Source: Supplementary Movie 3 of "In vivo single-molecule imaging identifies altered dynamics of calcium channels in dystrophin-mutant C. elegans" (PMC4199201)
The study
The authors image membrane proteins in living adult C. elegans, including voltage-dependent calcium channels (VDCC) in body-wall muscle, using complementation-activated light microscopy. The protein is fused to a dark, incomplete split-GFP, which becomes fluorescent only after binding an injected peptide (M3) that supplies the missing strand.

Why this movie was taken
It is an example of the raw VDCC imaging. The worm expresses UNC-36, the α2δ channel subunit, fused to split-GFP under its own promoter; it appears to be the strain with normal dystrophin, though the caption does not say so. M3 is injected into the body cavity, and the worm is anaesthetised (drug not named in the caption). One greyscale panel shows GFP emission under continuous 488 nm inclined-sheet (HILO) excitation, focused at the sarcolemma (muscle cell membrane). Illumination is not uniform across the field. Acquired at 80 ms per frame, played back at video rate; no clock is printed. Scale bar 10 µm.

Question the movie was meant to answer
What does the peptide-activated UNC-36 signal look like at the muscle surface, and how does it behave over time?

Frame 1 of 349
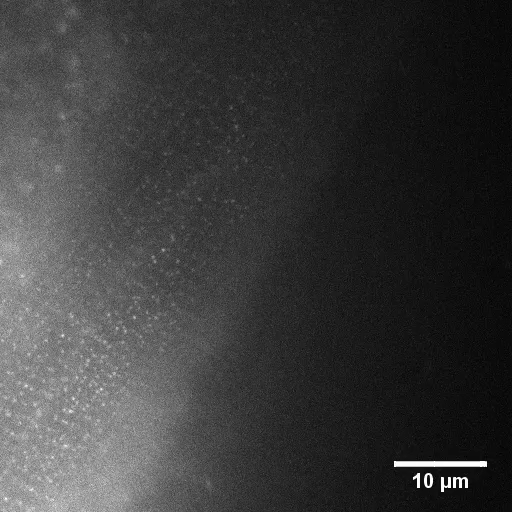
In the worm's body-wall muscle, voltage-dependent calcium channels in the sarcolemma open on depolarisation, and the calcium they admit drives contraction. UNC-36 is the α2δ subunit, which in other systems lies mostly outside the membrane and supports channel trafficking and gating. The split-GFP on UNC-36 stays dark until M3, delivered through the body cavity, completes it. The fluorescence should therefore report tagged subunits the peptide has reached, not the whole channel pool, nor whether channels are open. The study shows this same recording elsewhere as a normal worm whose muscles are held contracted by levamisole, a cholinergic agonist that causes spastic paralysis (PMC5931475). Any contraction noted below would thus be a further twitch. Continuous excitation now tests whether subunits wander or stay put, and how long their GFP lasts.

UNC-36 already sits in many discrete puncta, most near the diffraction limit, along an oblique band that is probably one strip of muscle. They form rows with a repeat of about 1.2-1.5 µm. Dense bodies of the contractile lattice lie 1.0-1.5 µm apart (PMC12703992), so anchoring near them is plausible, though no marker shows it. Unequal brightness could mean single subunits beside small clusters, or differences in focus and illumination. The dark side probably lies partly beyond the worm's edge. The haze and blurred spots beside the band are probably gut autofluorescence; an uninjected worm in the study shows similar ones without puncta. One frame cannot show mobility.

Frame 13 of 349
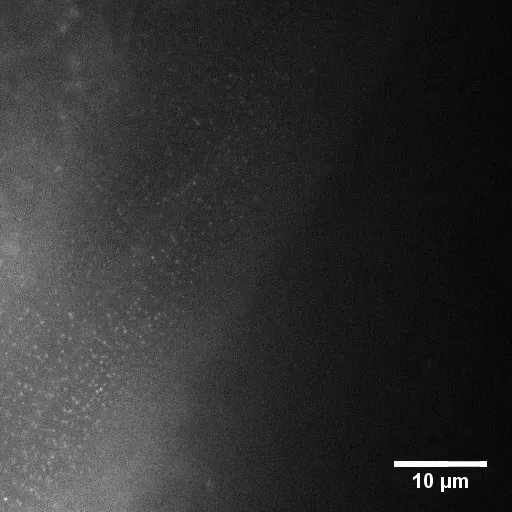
Most activated UNC-36 stays put at the sarcolemma over this first second (about 0.96 s at 80 ms per frame). Recognisable groups of puncta, including the bright pairs low in the muscle band, keep their arrangement, and the pattern as a whole shifts by less than 0.05 µm. A membrane protein diffusing freely at about 0.1 µm²/s would wander roughly 0.6 µm in that time, enough to scramble puncta only about a micrometre apart. Many subunits are therefore probably confined, perhaps by the channel complex's link to the cortex or dense bodies, though exchange within a spot would be hidden. The stable pattern also shows that the anaesthetised muscle is not shortening any further.

Meanwhile the puncta and surrounding haze dip together, partly recover and dip again, both ending about a fifth dimmer, and fewer spots rise above background. Bleaching is not expected to reverse within a frame or two, and channel removal should not dim the haze too, so fluctuating excitation or detection is the likeliest cause. Short oblique rows persist, strengthening the earlier hint of lattice-linked order.

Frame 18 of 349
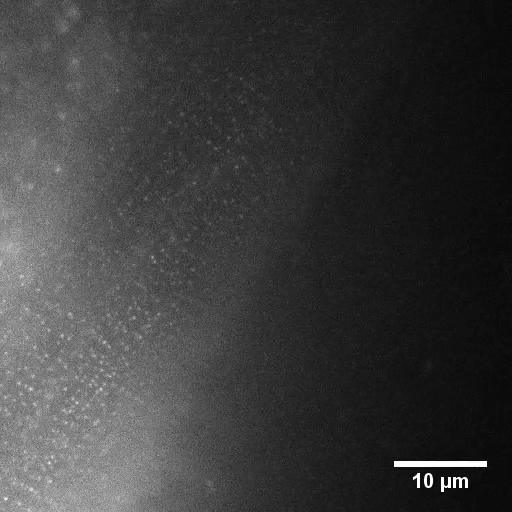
Most UNC-36 assemblies remain anchored at the sarcolemma over this further 0.4 s. The bright pair low in the muscle band, its neighbouring oblique row and the isolated puncta farther along the strip all keep their relative positions. This extends the case for confinement of many subunits, although steps smaller than a spot would be missed, and the muscle shortens no further.

Puncta and surrounding haze are brighter again, rising and dipping together along the way. Because bleaching is not normally reversible, this recovery supports fluctuating excitation or detection as the cause of the earlier dimming. Delivery of new channels would not brighten the haze as well.

Individual puncta also change unevenly, and more stand out in the far part of the band. GFP blinking, slight focus changes or a mobile minority pausing in view could each explain this; no spot can be followed along a clear path.

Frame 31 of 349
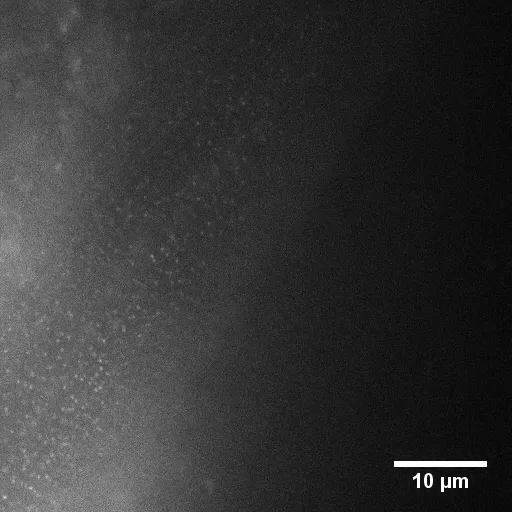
UNC-36 stays tethered at the sarcolemma across another second or so: the isolated bright pair midway along the muscle band and several spots at its lower end keep their arrangement. Longer watching with so little independent displacement strengthens the case for confinement, because freely diffusing subunits should have drifted well beyond a spot's width. Late in the interval the lower band, with its anchored puncta, creeps together by nearly 0.2 µm toward the far strip, which stays in place. The muscle sheet is therefore beginning to shorten very slightly, through a weak twitch or a pull from elsewhere in the body.

Within this framework, the oblique row in the lower band is less complete, with some members faint or lost and others still prominent. Blinking, bleaching of single GFPs or a mobile minority leaving could each thin the row. Mobile subunits would blur over an 80 ms exposure and merge with the haze, so the distinct puncta are biased toward slow or anchored molecules.

The puncta and haze again dim and recover together, then end dim. That favours fluctuating excitation or detection over net channel loss, so the fewer visible spots do not yet measure bleaching.

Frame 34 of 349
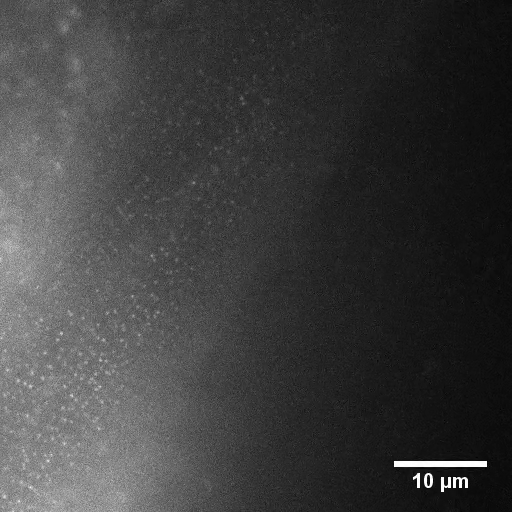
UNC-36 subunits remain anchored in the sarcolemma over this quarter-second (three frames, 0.24 s), and many that seemed lost are visible again in the same places. The oblique row in the lower muscle band fills back in, and a short line of puncta beside it, barely visible before, is now distinct. Subunits that reappear where they were had probably stayed there, undetected, which makes bleaching or departure less likely for these members of the row.

Most of this recovery is shared with the haze, so it again reflects overall excitation or detection. Some puncta brighten, fade and brighten again without matching the haze, which suggests GFP blinking or small focus changes at fixed sites. Exchange of subunits at the same site is possible but cannot be distinguished here.

The slight shortening continues: the lower band has now moved about 0.25 µm toward the far strip, which still holds its layout and place. That is less than 1% over some 30 µm of muscle, too small to scramble the puncta. The count of visible spots in any one frame underestimates the activated, immobile UNC-36.

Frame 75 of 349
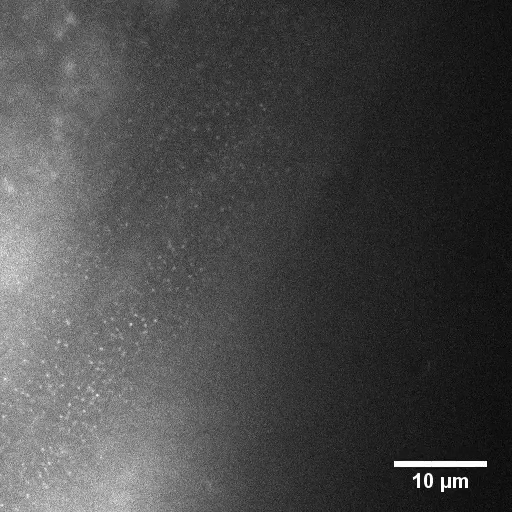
The muscle's slight shortening peaks and then reverses over these 3.3 s, and the worm's tissue slides the other way, carrying anchored UNC-36 with it. The lower band is closest to the far strip, by about 0.24 µm, in the first 0.4 s. It re-extends mostly within the next half-second, as band and strip both begin to slide. The lower band's oblique row and its bright neighbouring punctum travel about 1.0 µm and the far strip about 0.8 µm, mostly in the first half of the interval, then slow. Blurred spots deeper in the body, probably gut, move similarly. Shared motion rules out molecular diffusion as its cause. A weak twitch followed by body settling would fit, but passive squeezing of this region cannot be excluded. Relative to their neighbours many subunits barely move, so confinement still holds.

Against that moving framework, some puncta are lost, including the bright pair and an isolated punctum in the far strip, while a few mid-band spots become distinct. The haze ends brighter, so weaker excitation cannot explain the losses. Bleaching or blinking of individual GFPs, or a focal shift accompanying the drift, are likelier; departure of a few subunits remains possible.

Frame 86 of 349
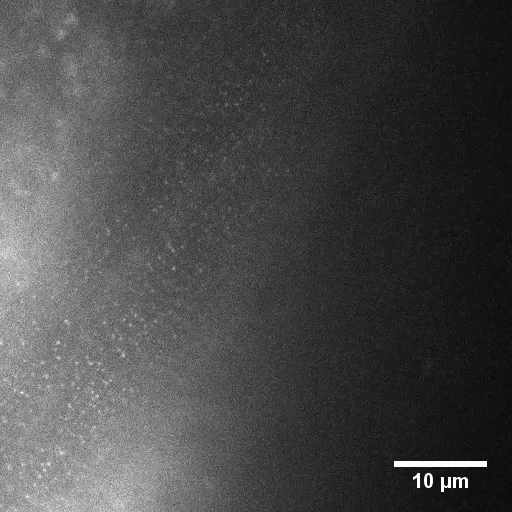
UNC-36 remains tethered at the sarcolemma over this 0.88 s, and the slow slide of the worm has essentially stopped. Several recognisable puncta in the lower muscle band, including the group of spots at its upper edge and isolated ones nearer the gut, keep their positions to within about a spot's width. With the tissue now still, this supports confinement without needing drift correction, and the muscle still shows no contraction.

Within that fixed layout, individual puncta change brightness independently. The brightest member of the oblique row fades, one punctum of a neighbouring pair is lost, and others nearby become more distinct. These changes continue without lateral drift, so a focal shift tied to the drift is less necessary as an explanation. GFP blinking, or bleaching in spots that do not return, fits better, although axial movement and exchange of subunits remain possible. The row as a whole also weakens early and then partly recovers, so the momentary loss of its members is not evidence that channels left.

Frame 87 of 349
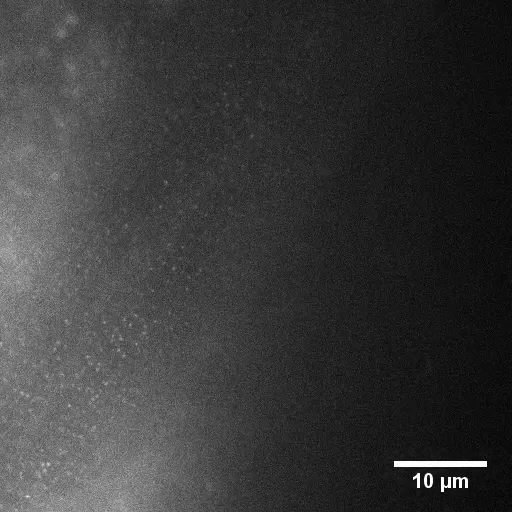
The UNC-36 population has not visibly rearranged in this single 80 ms step. The clustered puncta at the upper edge of the lower muscle band and the tight group at its bottom end stay in place, and the muscle does not contract. This adds little to the case for confinement, because even a subunit diffusing at 0.1 µm²/s would move only about 0.2 µm in that time, less than a spot's width.

Muscle puncta and the deeper, probably intestinal, haze dim together within one exposure. Endocytosis takes far longer and would spare the haze, so a dip in excitation or detection is the likely cause. Several puncta fade more than their surroundings while a few remain distinct, as expected if GFPs blink or if single-molecule signals sit close to the noise. One frame cannot separate these from bleaching, so the missing spots should not be counted as lost subunits.

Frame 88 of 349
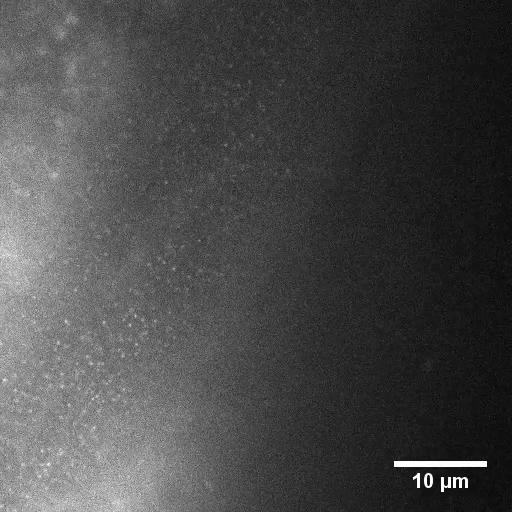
UNC-36 keeps its layout at the sarcolemma over this 80 ms step. Puncta in the cluster at the upper edge of the lower muscle band, isolated ones nearer the gut and a bright spot at the band's bottom end all reappear in place, and the muscle does not contract. Muscle puncta and the deeper haze brighten together, undoing the previous frame's dip. Such quick recovery rules out bleaching as the main cause of that dip and supports fluctuating excitation or detection.

Individual subunits do not all follow this rise. A neighbouring pair on the gut-facing side of the band and some spots just below the upper cluster fade against brighter surroundings, while others nearby become distinct. GFP blinking or single-molecule signals near the noise would explain this mixture. A mobile minority could contribute, but one step cannot link a lost spot to a new one, so these changes are not evidence of movement.

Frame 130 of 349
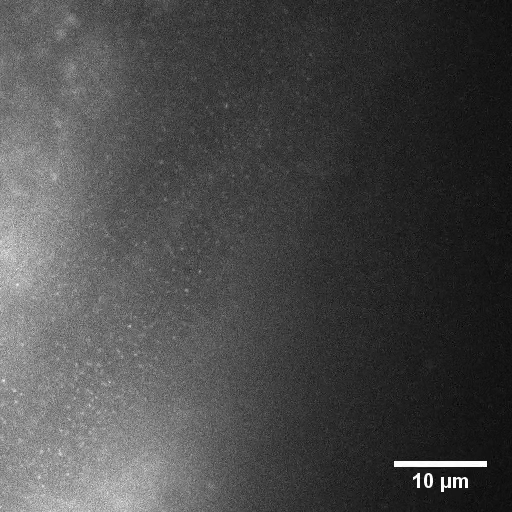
UNC-36 stays anchored, but fewer tagged subunits remain detectable after these 3.4 s. A punctum in the upper cluster of the lower muscle band and another at the band's gut-facing edge are still in place, while one in mid-band holds position for most of the interval, then fades. At 0.1 µm²/s each should have wandered about 1.2 µm, so confinement of these subunits gains support. The worm creeps by less than 0.2 µm and the muscle does not shorten.

The upper cluster and the bright group at the band's bottom end thin out unevenly, with partial recoveries, and finish sparser and fainter. Detectable puncta fall by roughly a tenth while the deeper haze, probably gut, ends nearly as bright as it began, so weaker excitation cannot explain this loss. Progressive bleaching of GFPs is the likeliest main cause, with blinking superimposed. A small focal shift could contribute, and departure or internalisation of some subunits cannot be excluded, but no punctum is seen leaving its site.

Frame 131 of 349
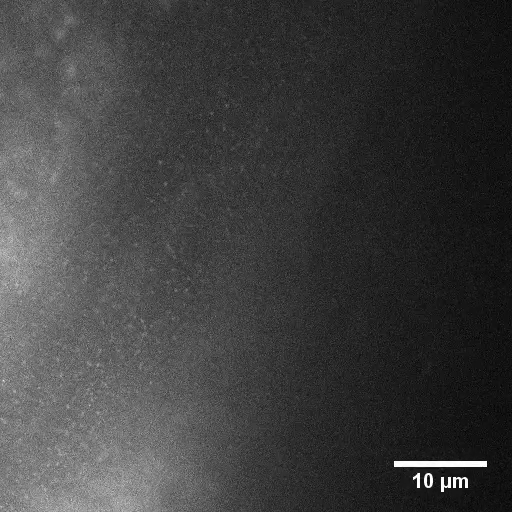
UNC-36 has not visibly redistributed in this 80 ms step, and the muscle does not contract. Subunits remain in place at the gut-facing edge of the lower muscle band, within its central cluster and in the far strip, though most are fainter. So short a step adds little to the case for confinement.

Muscle puncta and the deeper haze dim together, by about 15%, as in earlier dips that reversed within a frame, so weaker excitation or detection is the likeliest main cause. Some signals fall further: a bright spot over the gut-side haze weakens to near the noise without vanishing, and the bottom group almost merges with background. Single GFPs blinking or bleaching near the noise would explain this.

Just above the lower band, one punctum persists while a neighbour becomes distinct about 1.2 µm away. Faint signal had already been present at that neighbour's site, and a jump that long would need diffusion of several µm²/s, fast for a membrane protein and likely to blur. Noise or blinking of a separate, already resident GFP is therefore likelier than movement.

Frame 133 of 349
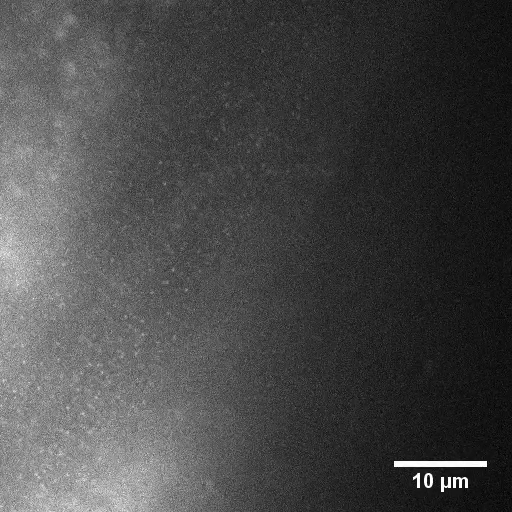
UNC-36 keeps its layout at the sarcolemma over this 0.16 s, and subunits that had nearly vanished are detectable again. The group at the bottom end of the lower muscle band re-emerges in the first 80 ms, then weakens but stays above background, so its previous fading was not simply bleaching or loss. The deeper haze also recovers, pointing again to a brief dip in excitation or detection.

Individual molecules vary on top of this. Just above the lower band, two puncta about 1 µm apart are both visible until the last step, when one fades and the other holds its place. A third nearby becomes distinct at once and stays put for the next exposure, as expected for an anchored GFP leaving a dark state. A short, elongated spot also appears near the faded one, but nothing shows a path between them, so blinking or noise near the detection limit remains likelier than movement. The muscle does not contract.

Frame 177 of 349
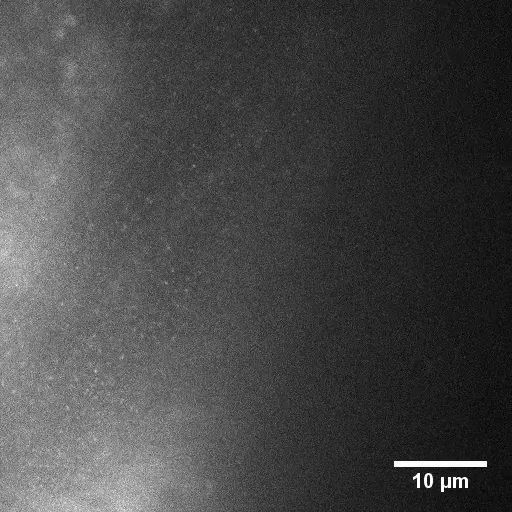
Tagged UNC-36 continues to bleach, but the survivors remain anchored at the sarcolemma over these 3.5 s. The punctum at the gut-facing edge of the lower muscle band stays within about a spot's width throughout, longer than a freely diffusing subunit should, and the muscle neither contracts nor drifts.

Just above the band, the short, elongated signal from the last note fades and returns at the same site as a compact punctum beside its steady neighbours. It is therefore probably an anchored subunit that blinks, although exchange at the site is possible.

The group at the band's bottom end is still prominent about 0.6 s in, then fades, partly recovers late, and ends nearly lost. The haze dims only modestly, so bleaching of GFP is the likeliest main cause, with blinking superimposed. Several puncta farther along the strip become distinct and hold their places for the last half-second. Most late puncta lie at sites that were already occupied, so dark-state recovery is the simplest explanation; fresh M3 binding or mobile subunits stopping there remain possible, and no arrival path is visible.

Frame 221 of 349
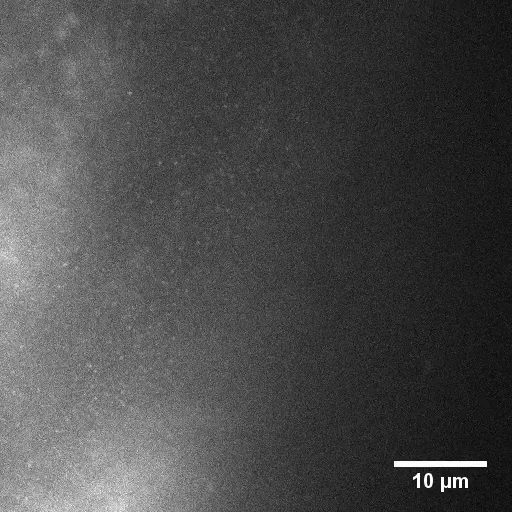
UNC-36 stays anchored while the detectable set keeps thinning and turning over during these 3.5 s. Just above the lower muscle band, a close pair and a third punctum nearby brighten and fade, yet return at the same sites and are still faintly there at the end. Subunits diffusing freely at 0.1 µm²/s would have wandered about 1.2 µm. The muscle neither contracts nor drifts.

Across the lower band, many puncta re-emerge about 0.6 s in as the haze brightens, so part of their previous faintness was an excitation dip laid over real loss. They then become sparse, and recovery of the haze at the end restores only some. Detectable puncta fall by nearly a fifth with the haze almost unchanged, as expected for gradual GFP bleaching beneath blinking and excitation changes.

In the far strip, a prominent punctum is lost, while a separate pair becomes visible early and keeps its place. Another appears near the gut-facing side in the last half-second and stays put. Dark-state recovery, new M3 binding or arrival of a mobile subunit could explain it; no path is visible.

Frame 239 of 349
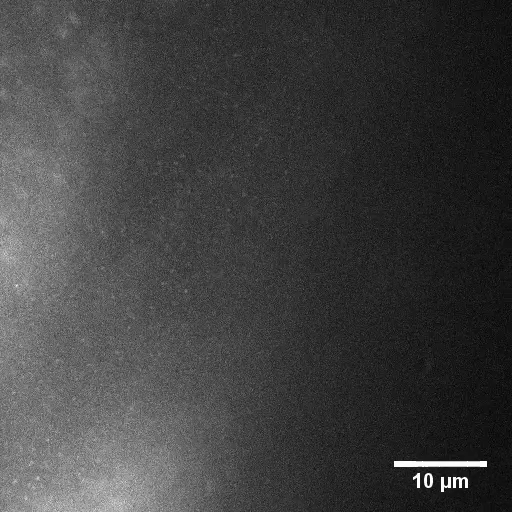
UNC-36 stays anchored over these 1.44 s while its detectable set thins. A punctum over the gut-side haze, already present at the start, brightens unevenly at its site and is strongest near the finish. Another, farther into the muscle, keeps its place and is also still visible. Signal has been detectable at both sites for many seconds, so these are long-lived, stationary subunits or small clusters whose brightness fluctuates, and no new arrival needs explaining. The muscle neither contracts nor drifts.

Elsewhere detection fails unevenly. The prominent punctum at the gut-facing edge flickers and ends faint, the cluster in the lower band weakens almost into background, and one member of the far strip's pair, still clear mid-interval, becomes faint while its partner remains. A spot near the band's bottom end persists in place. The haze also dips in the last two frames, so weaker excitation or detection explains much of this final loss; GFP bleaching and blinking probably explain the selective remainder, without requiring subunits to leave.

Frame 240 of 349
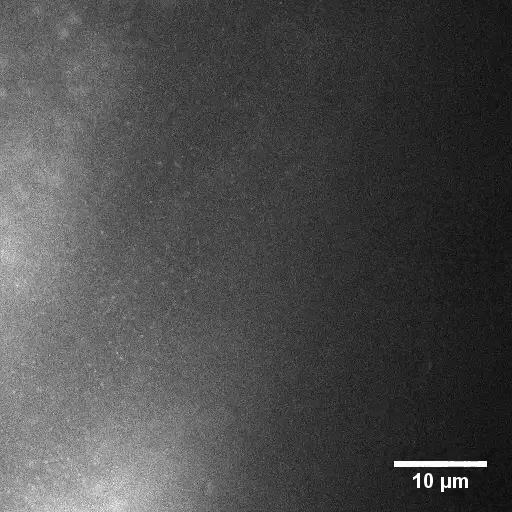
UNC-36 keeps its layout at the sarcolemma in this single 80 ms step, and the muscle does not contract. The punctum over the gut-side haze and the one farther into the muscle both stay at their sites but fade, while the surrounding haze brightens. Weaker excitation therefore cannot explain their fading, whereas GFP blinking, partial bleaching of a small cluster, or photon noise could.

In the lower band, a close pair about 0.7 µm apart and a few neighbours become distinct where there had been little more than faint signal. This partly reverses the recent near-loss of the cluster, so bleaching was not its sole cause. Brighter excitation or detection, plus GFPs leaving dark states, is the simpler explanation; fresh M3 binding or arrival of subunits cannot be excluded. A spot near the bottom end fades as signals appear elsewhere in that group, but one step cannot link them as movement.

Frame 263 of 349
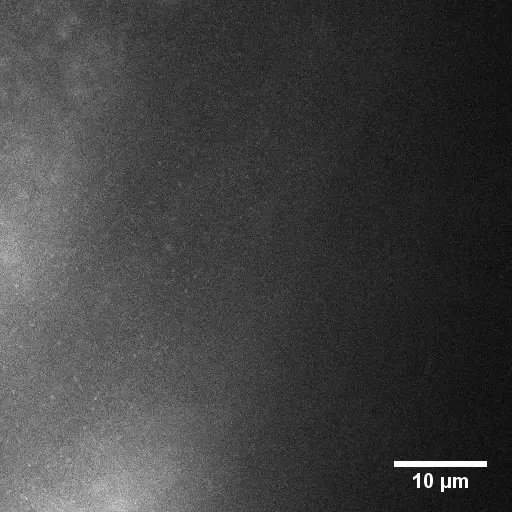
UNC-36 stays anchored over these 1.84 s, and the last frame shows fewer subunits. The punctum over the gut-side haze brightens within 0.3 s, weakens, then recovers at the same site, so its last fading was more likely blinking, a slight focus change or noise than the partial bleaching I offered. This punctum, one farther into the muscle and another near the gut-facing edge each stay within about a spot's width, whereas free diffusion at 0.1 µm²/s would carry them about 0.9 µm. The worm neither contracts nor drifts.

In the lower band, the close pair breaks up early; signal returns at one member's site midway, then is nearly lost. A punctum nearer the gut becomes distinct about 0.6 s in and holds its place, with no visible arrival path, so dark-state recovery or fresh M3 binding is likelier than movement. The haze ends about 13% dimmer, so a dip in excitation or detection probably explains most of the sparser final frame, with a smaller contribution from GFP bleaching.

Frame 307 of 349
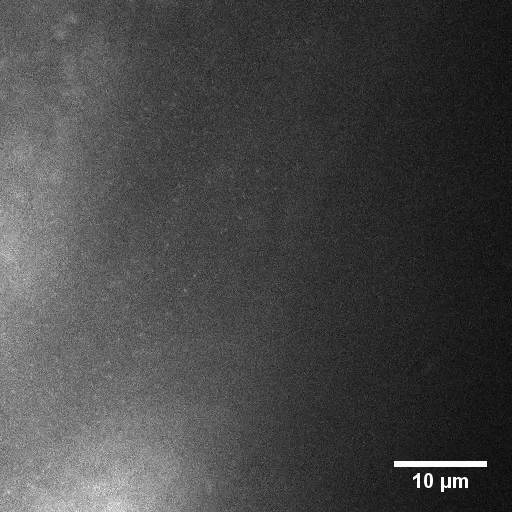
Subunits of UNC-36 remain anchored while the lower muscle band loses more of its detectable GFP over these 3.5 s. One punctum just above that band fades into background about 2.3 s in, then returns at the same site and is still there at the end, so blinking or a focal change is likelier than departure. Free diffusion at 0.1 µm²/s would have carried it about 1.2 µm. A far-strip punctum also holds its place. The worm is still for nearly the whole interval, but in the last quarter-second the lower band begins to creep, by about 0.1 µm, toward the stationary far strip.

In the lower band, two spots seen at the start are lost, become prominent together near 3 s at essentially their former sites, then fade again. Anchored subunits passing through dark states would explain this, although exchange at those sites is possible.

The band ends sparser and its bottom group fainter, although the haze is at least as bright as before. Weaker excitation cannot explain this loss, so cumulative GFP bleaching is the likeliest cause.

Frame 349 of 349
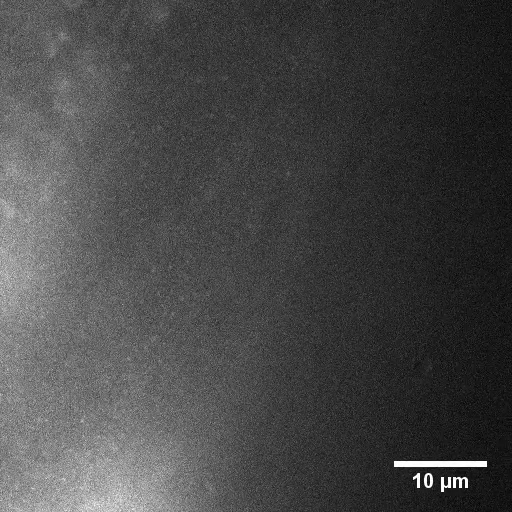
The muscle sheet shortens slightly again, then re-extends as the worm slides, and its remaining UNC-36 is carried along. In the first 1.1 s the lower band, with its puncta, moves about 0.6 µm toward the far strip, which hardly moves; most of the shortening lies in the middle of the strip, where it reaches about 3%. Over the next 1.4 s band and strip both slide the other way, the strip first, until their original separation is restored. The net displacement is about 2.8 µm for the muscle and 2.1-2.6 µm for the deep spots, probably gut. A small twitch against the levamisole contraction, followed by body recoil, fits this pattern, but compression from a movement elsewhere would look similar.

The puncta keep the same arrangement before and after this slide, although it carries them farther than their own spacing. That strengthens the case that surviving subunits are anchored to the sheet. Individual puncta are faint but at least as many are detectable as before the slide, so any focal change cost little; the sparsity compared with the start is mainly GFP bleaching, since the haze remains bright. This final sparsity does not show that channels left the membrane.

